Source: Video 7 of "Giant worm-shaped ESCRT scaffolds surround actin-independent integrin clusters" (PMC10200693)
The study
The authors examine where ESCRT proteins, which remodel membranes, are found at the plasma membrane of human monocyte-derived dendritic cells (moDCs) and other cell types, using fixed-cell and live imaging, and ask how this relates to cell adhesion, membrane repair and extracellular vesicles.

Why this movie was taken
It is part of the basic live-cell description of IST1, an ESCRT-III protein, at the membrane facing the glass. One moDC transfected with IST1-GFP (shown in orange) is filmed by TIRF microscopy, which lights only a thin layer next to the glass. The grey image appears to be transmitted light, though the paper does not say so. By the methods, cells were seeded without serum on a glass-bottom dish about 30 min before imaging at room temperature. This recording used high laser power; moDCs are described as highly sensitive to light damage. Single panel, one frame every 10 s, printed clock 0 to 1500 s (25 min). Scale bar 10.05 µm.

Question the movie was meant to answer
Under strong illumination, what happens over time to the IST1-GFP signal (its brightness, shape and position) and to the cell itself?

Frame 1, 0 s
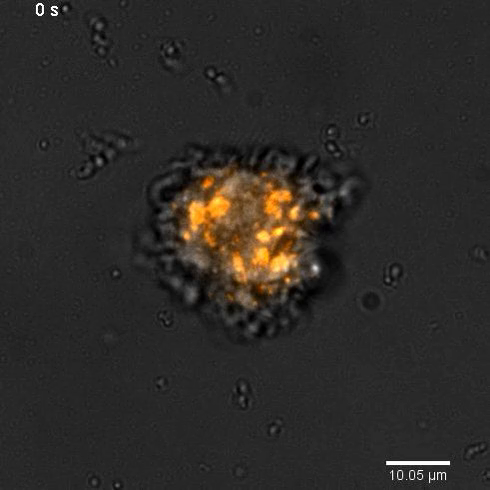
The dendritic cell has already gathered IST1 at the membrane it presses against the glass. IST1-GFP sits in roughly a dozen bright, irregular patches, up to about 3–4 µm across, plus smaller spots. They are scattered around a dimmer central area, over a weak diffuse haze that is probably cytosolic IST1 close to the glass.

IST1 is an ESCRT-III subunit. From other work, ESCRT-III proteins cycle between soluble cytosolic monomers and membrane-bound polymers, which the ATPase VPS4 remodels and disassembles. IST1 binds VPS4, and ESCRT-III acts in endosome sorting, vesicle shedding, cytokinesis and the closing of plasma membrane wounds. TIRF reports only IST1 within roughly 100–200 nm of the glass, so these patches are at or just above the ventral membrane; endosomes lying against it could contribute, and overexpression could enlarge them.

The cell is attached but only modestly spread, about 30 µm across, with a ruffled, folded margin that carries little IST1 signal, perhaps because it is lifted off the glass. I see no large blebs or obvious collapse, so it looks intact at the start. Strong light now tests it: photodamage could wound membranes and recruit more IST1, while bleaching or detachment would dim the signal. One frame cannot show whether the patches are stable or turning over.

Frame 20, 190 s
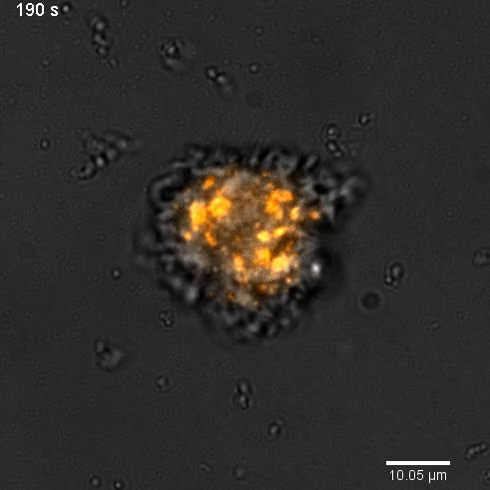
IST1 stays anchored at the same sites for the first three minutes. Every large patch at 0 s can be found at 190 s within about 0.1 µm of where it was relative to debris on the glass, with no clear new patch and no merging. Freely trafficking endosomes would usually wander over this time, so this favours structures held at the ventral membrane, although docked or immobile endosomes remain possible. Fixed position does not mean fixed molecules: subunits could exchange within a patch without its moving.

The change in signal is slight: most patches and the haze between them keep their relative levels, the haze toward the upper part of the contact becomes a little stronger, and a few small spots at the lower edge weaken. Small changes in how closely the membrane sits to the glass could do this. The total displayed signal stays level under strong light, but this cannot rule out bleaching if the display was rescaled.

The cell keeps its outline and attachment, without blebbing, and its marginal folds barely move. That is quiet for a dendritic cell, perhaps because of room temperature or early light stress. So far, strong light has triggered no visible wave of IST1 recruitment.

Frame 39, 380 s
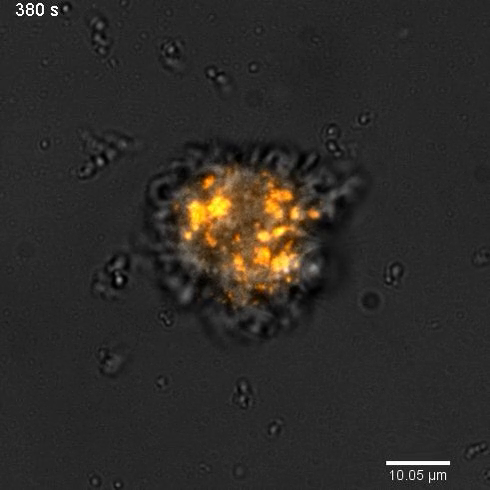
IST1 keeps its ventral sites for a second three-minute stretch, but they no longer all behave alike. The two largest patches, side by side, brighten and look slightly fuller, nearly touching by 380 s, and a small spot near the middle of the contact area becomes clearer from about 250–280 s. Other large patches, including those on the right, barely change, while the haze over the upper part of the contact thins. A single change in illumination or display should affect all sites alike, so local gain and loss of IST1, or small changes in how closely the membrane sits to the glass, probably contribute. None of this measures bleaching, because only relative changes can be read if the display was rescaled.

The cell's outline and attachment hold, but by 380 s its lower marginal folds look smoother and less contrasted, while nearby debris stays sharp. This may be early loosening of the cortex or slight swelling under light stress; ordinary ruffle remodelling is also possible. There is still no clear bleb and no general surge of IST1.

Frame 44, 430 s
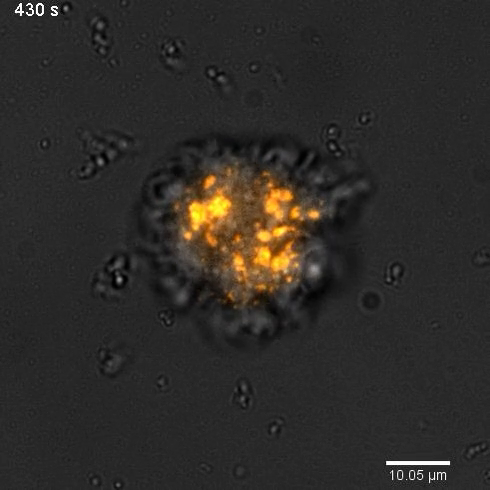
The dendritic cell now appears to be swelling at its margin while IST1 holds its place at the ventral membrane. From about 400 s the cell's edge creeps outward on several sides by about 1 µm, and its crisp folds become smoother and blurred, while debris on the glass stays sharp, so this is not a focus shift. Ordinary ruffling would be more local, so this strengthens the earlier suspicion of light stress. Probably the cortex is loosening its grip on the membrane, or water is entering through damaged membrane and using up the folds as spare surface. No discrete bleb stands out yet.

The IST1 patches neither move nor spread with the margin, which suggests they are held at the contact area. Several look more rounded and separate, especially in the upper right cluster, where the surrounding haze thins; the haze at the centre of the contact does not. This local thinning fits slight lifting of the upper ventral membrane off the glass better than a general loss of cytosolic IST1. No new IST1 gathers at the swelling edge, although TIRF would miss recruitment above the glass.

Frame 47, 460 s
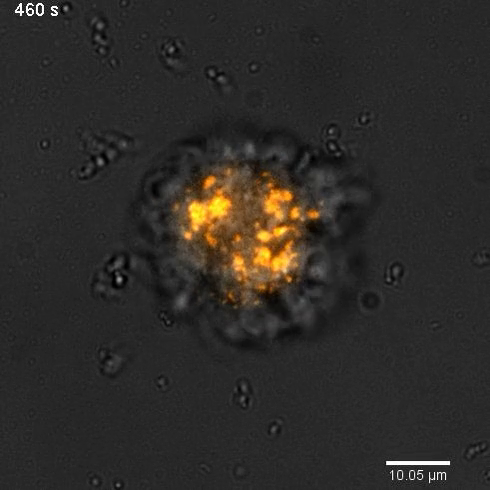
The dendritic cell's margin is now giving up its folded structure, and the change speeds up: it is gradual until 450 s, then marked by 460 s. The long ridge on the upper right flank loses its crisp edge, and soft, rounded, low-contrast lobes replace folds there and along the lower right, partly filling the notch between them. Such folds are normally held up by actin, so the supporting cortex is probably failing while the membrane is pushed outward by pressure or water entry. These lobes could be early blebs, but none has a clear boundary, and a vigorous ruffling burst is not fully excluded.

IST1 stays where it was. The paired large patches and the right-hand clusters keep their positions and relative brightness, and even the outermost right-hand spot, closest to the deforming flank, does not shrink. The ventral anchorage of IST1 therefore outlasts the disruption at the edge, and the TIRF layer shows no new IST1 recruitment to the altered margin.

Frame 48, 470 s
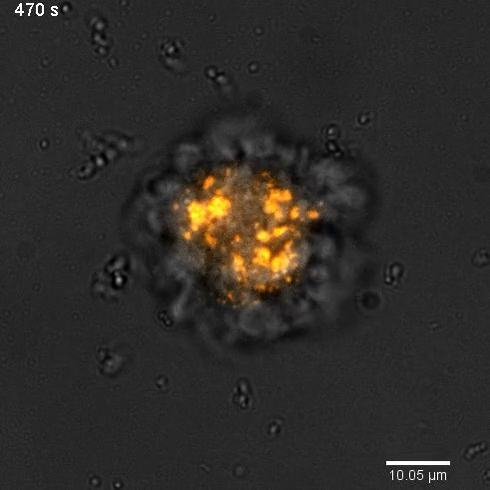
The dendritic cell is now blebbing, or close to it, around most of its circumference. Within 10 s the upper margin pushes out a pale, rounded bulge by roughly 2–3 µm, the upper left edge advances less, and the soft lobes on the right flank become fuller and rounder. In other cells, blebs inflate over seconds to tens of seconds when pressure drives cytosol under membrane that has come off the actin cortex, and this speed and shape fit that better than ordinary ruffling. Involvement of several sides at once suggests cell-wide cortical failure or water entry, probably from photodamage, rather than one local wound. The lobes are blurred, so they probably bulge above the glass.

IST1 does not follow. The paired large patches and the right-hand clusters keep their positions and nearly their brightness, so the ventral contact still holds as the free surface deforms. The central haze does not drop abruptly, giving no sign of sudden cytosol loss. IST1 recruited to the raised blebs would be invisible here.

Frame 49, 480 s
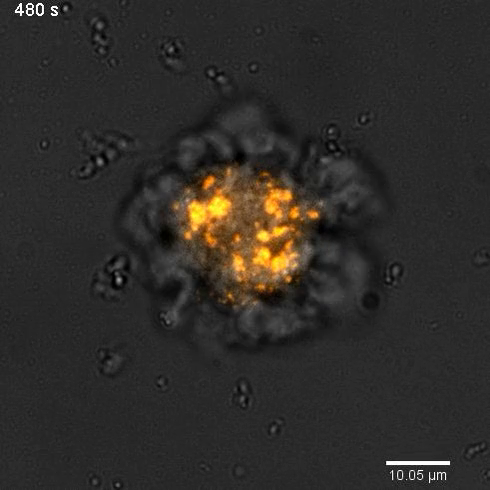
The dendritic cell's blebbing reaches its fastest growth. In 10 s the upper bulge and the right flank each advance by about 3 µm, and the lower right lobe widens into a broad fan with faint folds radiating from the contact area. Curved ridges also stand out at the upper left and lower left. The folds are probably remnants of the ruffled surface that have not yet been pulled smooth, as expected if pressure is inflating membrane that was stored in wrinkles. Dendritic cells also extend thin veils and ruffles built by actin, so some actin-driven movement may be mixed in, but simultaneous advance on several sides fits pressure better. Without an actin or membrane-integrity marker, the movie cannot tell cortical failure from water entry.

IST1 remains uncoupled from this movement. The paired large patches, the right-hand clusters and even the outermost spot keep their positions and nearly their brightness, and the haze is unchanged. The ventral contact therefore still holds, with no visible IST1 recruitment near the glass.

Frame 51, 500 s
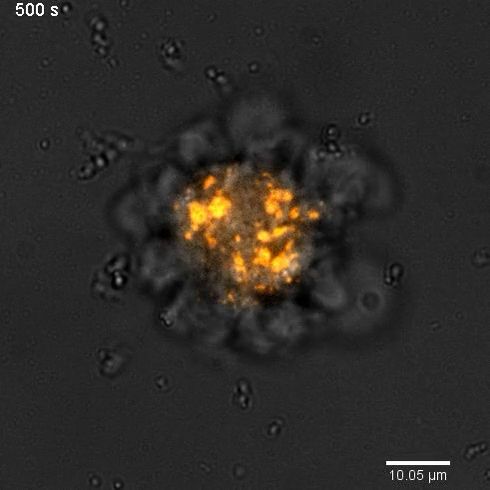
The dendritic cell is now clearly blebbing: several folded lobes inflate into smooth, rounded bulges within 20 s. The upper bulge becomes a dome roughly 8–9 µm wide. The lower right fan loses most of its radiating folds and becomes a broad, pale lobe that spreads over the right flank by a few micrometres. The hooked ridge at the lower left also fades into soft lobes by 500 s, and the left and upper right edges advance about 1–2 µm. Membrane unfolding under internal pressure, after the cortex weakens or water enters, would explain both the smoothing and the growth on all sides. Light damage is the probable trigger, but no marker here tests membrane integrity.

IST1 patches keep their positions, shapes and nearly their brightness, and the central haze persists. The ventral contact therefore remains in place, with no sign of abrupt cytosol loss. No IST1 appears beneath the bulges, though TIRF would miss it there if they overhang the glass.

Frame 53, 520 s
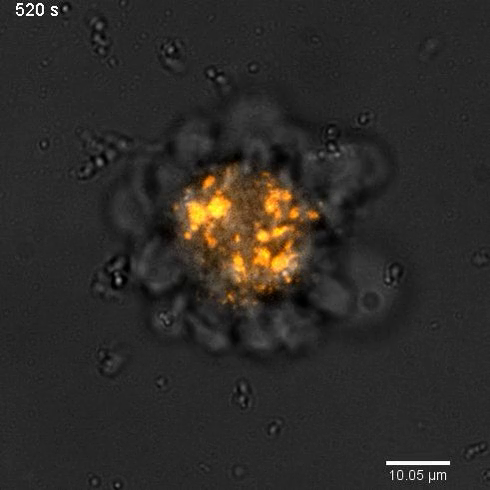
The dendritic cell's blebbing now looks more like reshaping than further overall expansion. Over 20 s the left edge and the broad pale lobe on the right flank still creep out by about 1 µm or less, and the lower margin resolves into several rounded lobes with dark clefts between them. The upper dome, which rose about 6 µm in the 20 s around its start, stops growing and its boundary fades, while the upper right lobe becomes rounder without extending much further. Slower growth would fit pressure being relieved by the added volume, or the spare membrane in the folds running out. Cortical actin reassembling under the blebs could also slow them, but no lobe has clearly retracted. The fading could mean that the lobes have risen out of focus or that their contents are thinner.

IST1 stays at its ventral sites. The paired large patches, the elongated right-hand patch and the small central spot keep their shape and relative brightness; only the upper right cluster and the outermost spot weaken slightly, as a small local membrane lift would do. The haze persists, so I see no sudden leak of cytosolic IST1 and no new recruitment near the glass.

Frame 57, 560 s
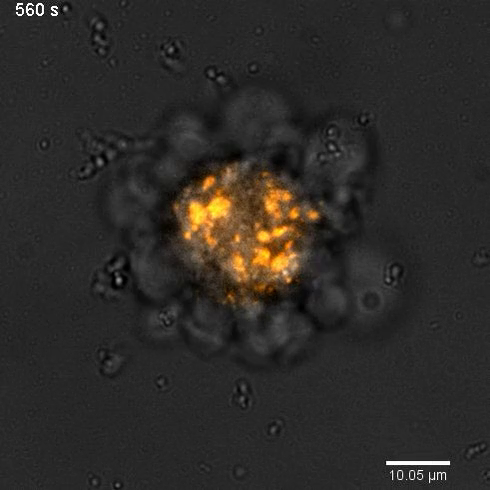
The dendritic cell's blebs are now rounding up individually, and they no longer all move outward. The upper dome regains a clear boundary, creeps out by about 1 µm and reaches about 10 µm across, while the lower lobes swell into smoother spheres and push out by 1–2 µm. The upper right lobe instead draws its outer edge back by roughly 2–3 µm, leaving small crumpled folds on the flank below it. Actin rebuilding under that bleb could pull it in, but rounding up off the glass, or fluid shifting into neighbouring lobes, is equally possible. Spherical shapes fit pressure held by membrane tension with little cortical support.

IST1 keeps the same ventral map. The smallest spots along the lower edge and the haze over the upper part of the contact fade a little, perhaps through slight membrane lifting there, while the large patches and the central haze keep their relative levels. The contact therefore holds, cytosolic IST1 near it has not drained away relative to the patches, and no new IST1 site appears near the glass.

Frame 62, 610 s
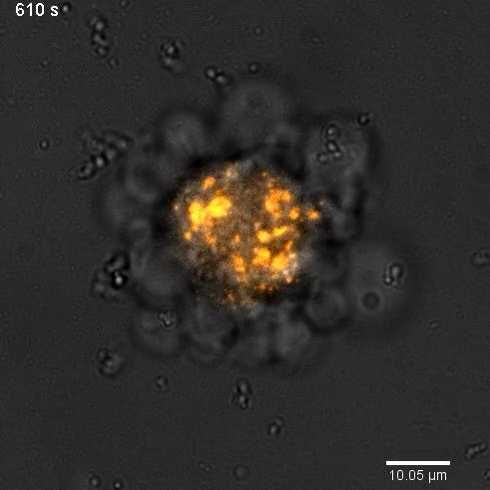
The dendritic cell is now keeping its blebs instead of cycling them. The upper dome has persisted for about 140 s since its first bulge at 470 s, and by 610 s it sits slightly farther out. The upper left and lower right lobes round into discrete spheres, smaller ring-like lobes appear along the left flank, and the lower left lobe spreads by about 1 µm. In other cells, blebs expand for about 10–30 s and a rebuilt actin cortex retracts them within 1–2 min [PMC4632591]. The upper right lobe does not continue its earlier withdrawal, so active retraction there now looks less likely. Lasting, pale, smooth blebs suggest watery contents and failed cortical repair, probably from photodamage, although room temperature could also slow retraction.

IST1 keeps its large ventral patches in place and at steady levels relative to each other. The haze and small spots thin slightly along the lower right edge of the contact, perhaps because membrane is lifting there, and hold or strengthen slightly toward the left. Central haze keeps pace with the patches, so there is no selective loss of soluble IST1. The fluorescence is also becoming noisier at the same displayed brightness, a first sign that bleaching is being offset by the display. No new IST1 site forms near the glass.

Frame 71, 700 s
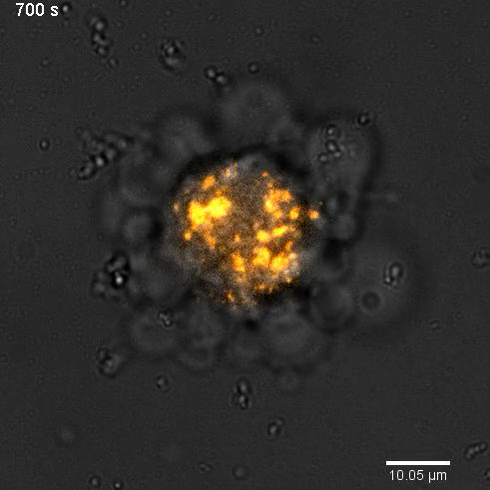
The dendritic cell keeps its blebs for another 90 s and converts more of its remaining folds into them. The crumpled upper right flank smooths into one larger lobe whose edge moves out by about 1–2 µm, with a small round bleb forming below it, and the lower lobes also swell slightly. This supports lasting failure of cortical repair over ordinary bleb cycling. Most lobes turn paler with softer edges, as would happen if water dilutes their contents or they rise out of focus. A faint, beaded strand appears beyond the right flank by 680 s, perhaps a membrane tether. A small pale sphere lies just outside the lower lobes from about 650 s, but a shed vesicle, a new bleb and drifting debris look alike here.

IST1 holds its ventral map: the paired large patches stay brightest and look slightly fuller, while the haze over the upper part of the contact thins further, consistent with local membrane lifting there. At the lower left the haze does not thin and its edge reaches slightly farther out. The central haze keeps its level relative to the patches, so a selective loss of cytosolic IST1 is still not evident.

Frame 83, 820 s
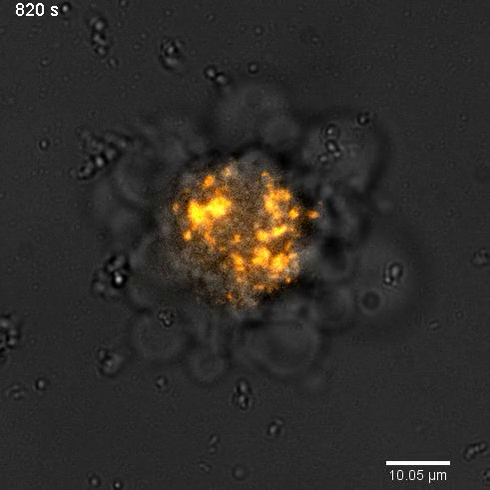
The dendritic cell keeps enlarging and rearranging its blebs, with no sign of cortical recovery after more than five minutes. Two lower lobes swell into clearer spheres, one about 11–12 µm wide, and the upper right lobe moves out by another 1–2 µm. A smaller lobe rounds up beside the upper dome, while the upper left sphere loses its outline among broader, paler lobes. This fits continued water entry and weak cortical support, with fluid perhaps passing between lobes. The small sphere outside the lower lobes shifts sideways by a few micrometres, so it is probably loosely tethered or free, though its origin remains unclear.

IST1 still holds its large ventral patches in place, but the weaker signal shifts across the contact: haze strengthens and reaches about 1 µm farther on the left and lower left, while haze and small spots weaken at the right and upper right edge, including the outermost spot. Membrane settling toward the glass on one side and lifting on the other would explain opposite changes that a uniform display gain cannot. Uneven bleaching is another possibility. Haze and patches at the centre keep their ratio, so no selective loss of soluble IST1 shows, and no new patch forms.

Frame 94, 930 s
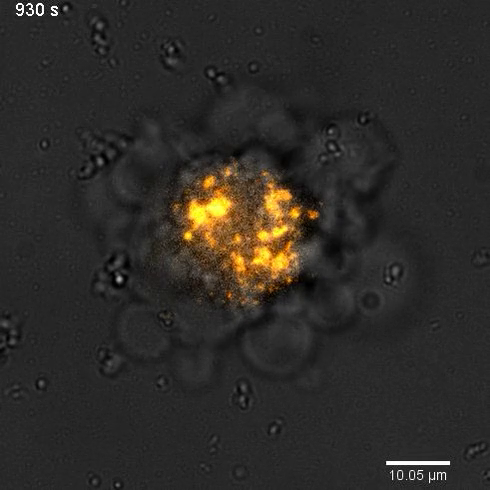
The dendritic cell is still moving its surface into blebs more than seven minutes after the first bulge, with growth now local. Around 880–890 s a new broad lobe swells from beneath the lower margin into the gap between two existing spheres, with a dark cleft along its edge. The lower left sphere is displaced outward by about 2–3 µm, while its larger neighbour keeps its size. Fluid or loose membrane shifting between lobes could explain this as well as fresh water entry. The upper right lobe expands slightly, then its outer edge turns uneven by 930 s. That may be early deflation, but one brief change does not show cortical recovery.

IST1 keeps its large patches in place, whereas the haze and faint spots along the lower and right edges of the contact thin. Because only the edges lose signal relative to the patches, local lifting of the ventral rim or local IST1 loss fits better than bleaching acting evenly. Bleaching is nevertheless under way: the fluorescence becomes much noisier while its displayed brightness stays level, and a debris particle off the contact begins to show signal. Patch brightness therefore no longer tells how much IST1-GFP is left. No new IST1 patch forms.

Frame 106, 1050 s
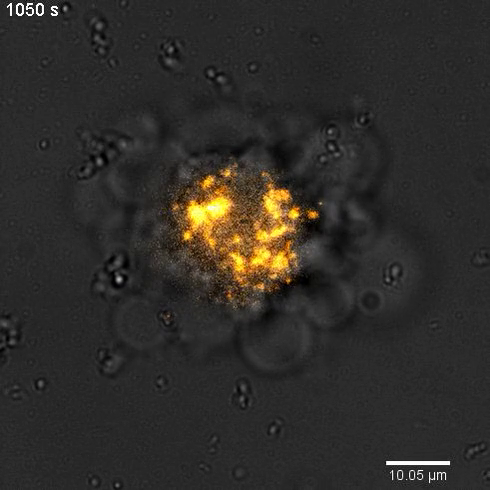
The dendritic cell is now losing some of its blebs while keeping others, the first clear inward movement after the blebs formed. From about 1000 s the edge of the upper dome falls, and by 1050 s it is a broader, flatter outline about 4 µm lower. The small lobe between the two lower spheres disappears between about 970 and 1020 s. Over the same minute a lobe at the upper left pushes outward by a few micrometres, so part of the dome's fluid may be passing into it. The upper right lobe becomes smooth again but its edge barely moves, and the large lower sphere and broad right lobe hold their size, so this is not general recovery. Actin rebuilding could retract individual blebs, but falling pressure, fluid transfer or leakage through damaged membrane fit equally well.

IST1 keeps its large patches fixed. The haze becomes grainier but not broader, and it thins at the right and lower edges of the contact. The grain reports fewer photons stretched to the same displayed brightness, so it is a sign of bleaching and not of IST1 leaving patches. No new large patch forms, so bleb shrinkage brings no obvious IST1 recruitment within the TIRF layer.

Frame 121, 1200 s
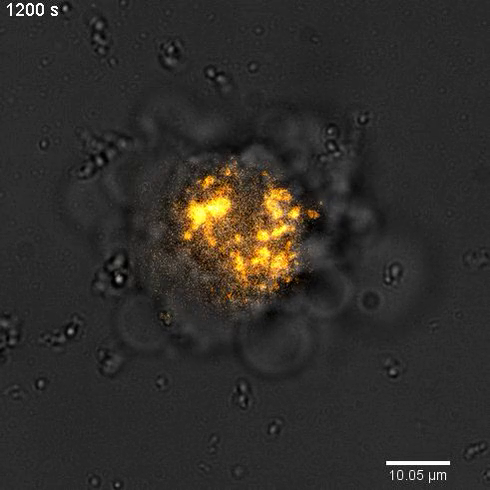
The dendritic cell loses its blebs one after another on its upper side while others keep their volume. The upper dome finishes collapsing by about 1080 s, having withdrawn roughly 9 µm in 80–90 s. The upper right lobe then falls in by about 5–8 µm between about 1080 and 1165 s and is left crumpled. The upper left lobe peaks at about 1080 s, just as the dome disappears, then gives back a few micrometres. The large lower sphere and the broad right lobe persist. Loss in one lobe alongside gain in its neighbour fits fluid passing between them. The speed also resembles actin-driven retraction in other cells, which takes 1–2 min [PMC4632591], and local leakage remains possible.

IST1's weak signal extends about 1 µm farther on the left, continuing a slow creep since about 600 s, while the right edge and the outermost right-hand spot weaken. Opposite changes on the two sides suggest that the contact settles on the left and lifts on the right, though uneven bleaching could contribute. The haze looks broadest at 1200 s itself, but that single frame is brighter and smoother than its neighbours, so I do not read a sudden spread. The large patches stay fixed, and no new patch forms in the newly covered area.

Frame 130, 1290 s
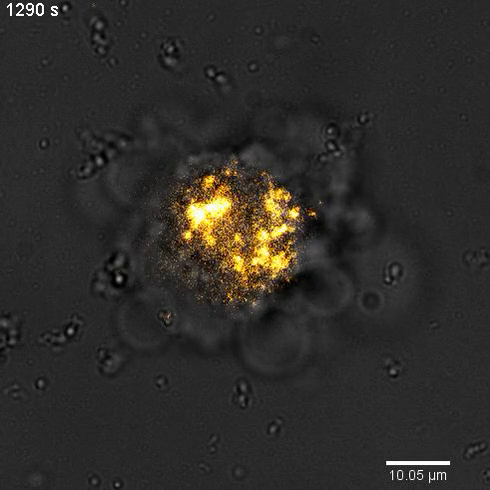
The dendritic cell reshapes less, but its left side is still losing volume. Between about 1210 and 1280 s the left lobe draws in by roughly 3 µm, and a lobe at the upper left continues to shrink more slowly. The large lower sphere, its smaller neighbours and the broad right lobe keep their size and place. This is the latest in a sequence of single-lobe losses, so the cell is not recovering as a whole. Falling pressure, leakage, fluid moving to other lobes or a locally rebuilt cortex could each remove one lobe at a time, and nothing here separates them.

IST1 keeps its ventral map, with the outermost right-hand spot shrinking further. The paired patches look brighter and the interior grain coarser, but a debris particle off the contact also shows stronger signal, the noise keeps rising and the total displayed signal jumps from frame to frame. These point to a bleaching signal amplified by the display, so I do not call this fresh IST1 recruitment. The haze on the left flickers with these jumps and shows no clear advance or retreat. The fixed patches remain the firm finding: they outlast the disrupted free surface.

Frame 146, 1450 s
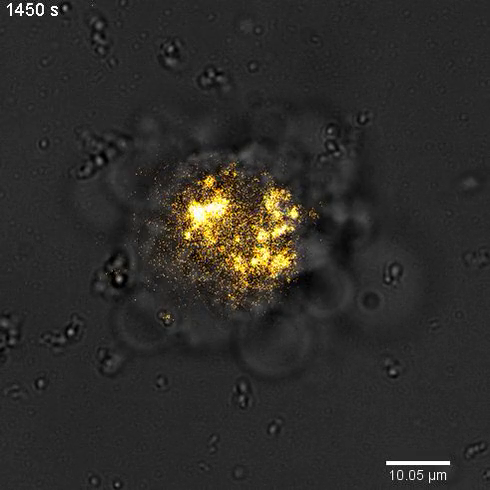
The dendritic cell has settled into a swollen, nearly motionless state. Over these 160 s the large lower sphere, its neighbours and the broad right lobe neither retract nor clearly grow, so inflow, pressure and membrane tension may have come into balance. Failed actin repair fits this, but the movie cannot show whether the cell is dead.

IST1 still marks the same ventral sites: the paired large patches and right-hand clusters stay in place, arguing for durable anchoring at or just above the contact. The outermost right-hand spot thins to a few specks by 1450 s and the right edge of the haze weakens, through bleaching, local lifting or IST1 loss. The clusters look more broken up mainly because few photons remain: the signal is now strongly grainy, and debris gains specks as well. Weak signal at the left edge strengthens but reaches at most about 1 µm farther, so settling membrane with some soluble IST1 there is possible and amplified autofluorescence is an alternative. I see no new patch, so late IST1 recruitment remains unsupported.

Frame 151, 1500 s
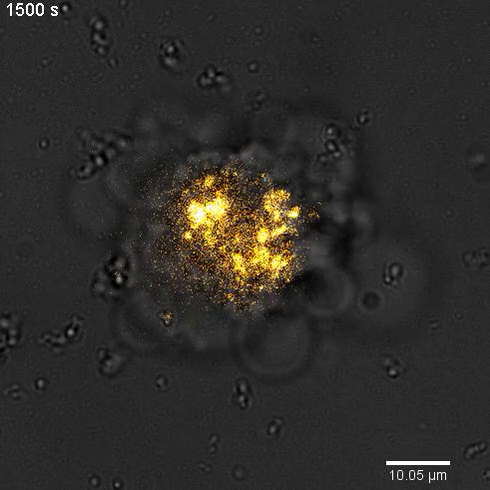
The dendritic cell stays swollen and nearly still through the last 50 s. The large lower sphere and its neighbours keep their size and place, and no remaining lobe retracts, so the movie ends without general recovery of the surface.

IST1 also keeps its ventral map: the paired large patches and right-hand clusters remain where they were, and only their fine outlines and the surrounding grain flicker from frame to frame, as noise in a weak signal would.

Over 25 min, IST1's main sites outlast a marked failure of the free surface that began around 400–470 s, probably from light damage. This favours durable anchoring at or just above the contact, although subunits could still exchange, or the polymer could have become locked in a dying cell. The steady displayed brightness hides a large loss of fluorescence: the noise relative to the signal has risen about fourfold. I saw no clear wave of IST1 recruitment near the glass, but a slow gain could be hidden by bleaching, and recruitment to raised blebs would have been missed.

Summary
The dendritic cell holds IST1-GFP in about a dozen fixed patches at or just above its ventral membrane, over a weaker, probably cytosolic haze. In other work, ESCRT-III subunits exchange between cytosol and membrane polymers; this movie shows stable sites but cannot measure exchange. From 0 to about 400 s the outline holds, while the paired largest patches brighten relative to others. The margin softens and creeps outward from about 400 s, and by 470–500 s its folds inflate into blebs on nearly all sides, at up to about 3 µm in 10 s. These enlarge and rearrange until about 1000 s. Lobes then collapse one after another: a small lower lobe, the upper dome (by 1080 s), the upper right lobe (by about 1165 s) and part of the left lobe (by about 1280 s), while a large lower sphere and a broad right lobe persist to 1500 s. Cortical failure or water entry after light damage is the probable cause. The main IST1 patches keep their positions throughout. Weak signal creeps about 2–3 µm outward on the left after about 600 s and retreats on the right, perhaps through membrane settling and lifting. The growing graininess reports bleaching. Cell death is possible but untested.

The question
The movie answers this partly. Position is clear: the 0, 470, 560, 1050 and 1500 s frames show the same main patches in the same arrangement. Shape changes modestly, with the outermost right-hand spot nearly gone. Absolute brightness cannot be read: the displayed total stays nearly level, but noise relative to signal rises about fourfold and debris gains signal after 800 s, so a bleaching signal was probably rescaled for display. Only relative changes between sites are meaningful. Blebbing is clear from 470 to 560 s, and lasting blebs remain at 1500 s. I saw no clear new patch near the glass. A companion recording of another IST1-GFP dendritic cell at very low laser power shows no such blebbing over 27 min, which supports light as the cause. That cell was filmed straight after seeding, so one pair of cells is not proof. TIRF would miss IST1 recruited to raised blebs, although laser wounding recruits ESCRT-III in other cells [PMC9229795].

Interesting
1. The blebs seem to overhang the glass: at 560 s, debris stays sharp and in place within the outlines of the upper right and right lobes. The adhered ventral membrane may resist detachment while the free surface fails. Fairly confident; test with confocal z-stacks, membrane dye and an adhesion marker.

2. IST1 patches outlast the surface failure. On yeast endosomes ESCRT-III assemblies last 3–45 s [PMC5665648], so sites fixed for 25 min are unusually durable. VPS4 takes apart filaments containing Ist1 least efficiently [PMC9229795], which may help; a ventral scaffold, immobile endosomes, or polymers locked by ATP loss in a dying cell are alternatives. Confident of the persistence, not the cause; test with FRAP before and after blebbing, endosome markers, an ATP sensor and VPS4 inhibition.

3. Blebbing starts after roughly 400 s of near quiet and involves most sides within about a minute, yet the blebs that disappear do so singly, up to about 500–600 s later. The upper dome collapses as its upper left neighbour swells, so fluid may pass between lobes. Damage may accumulate until a cell-wide threshold, such as calcium entry or actin detachment, is passed. Moderately confident of the pattern, unsure of the cause; test by varying laser dose while imaging calcium, F-actin and propidium iodide entry.

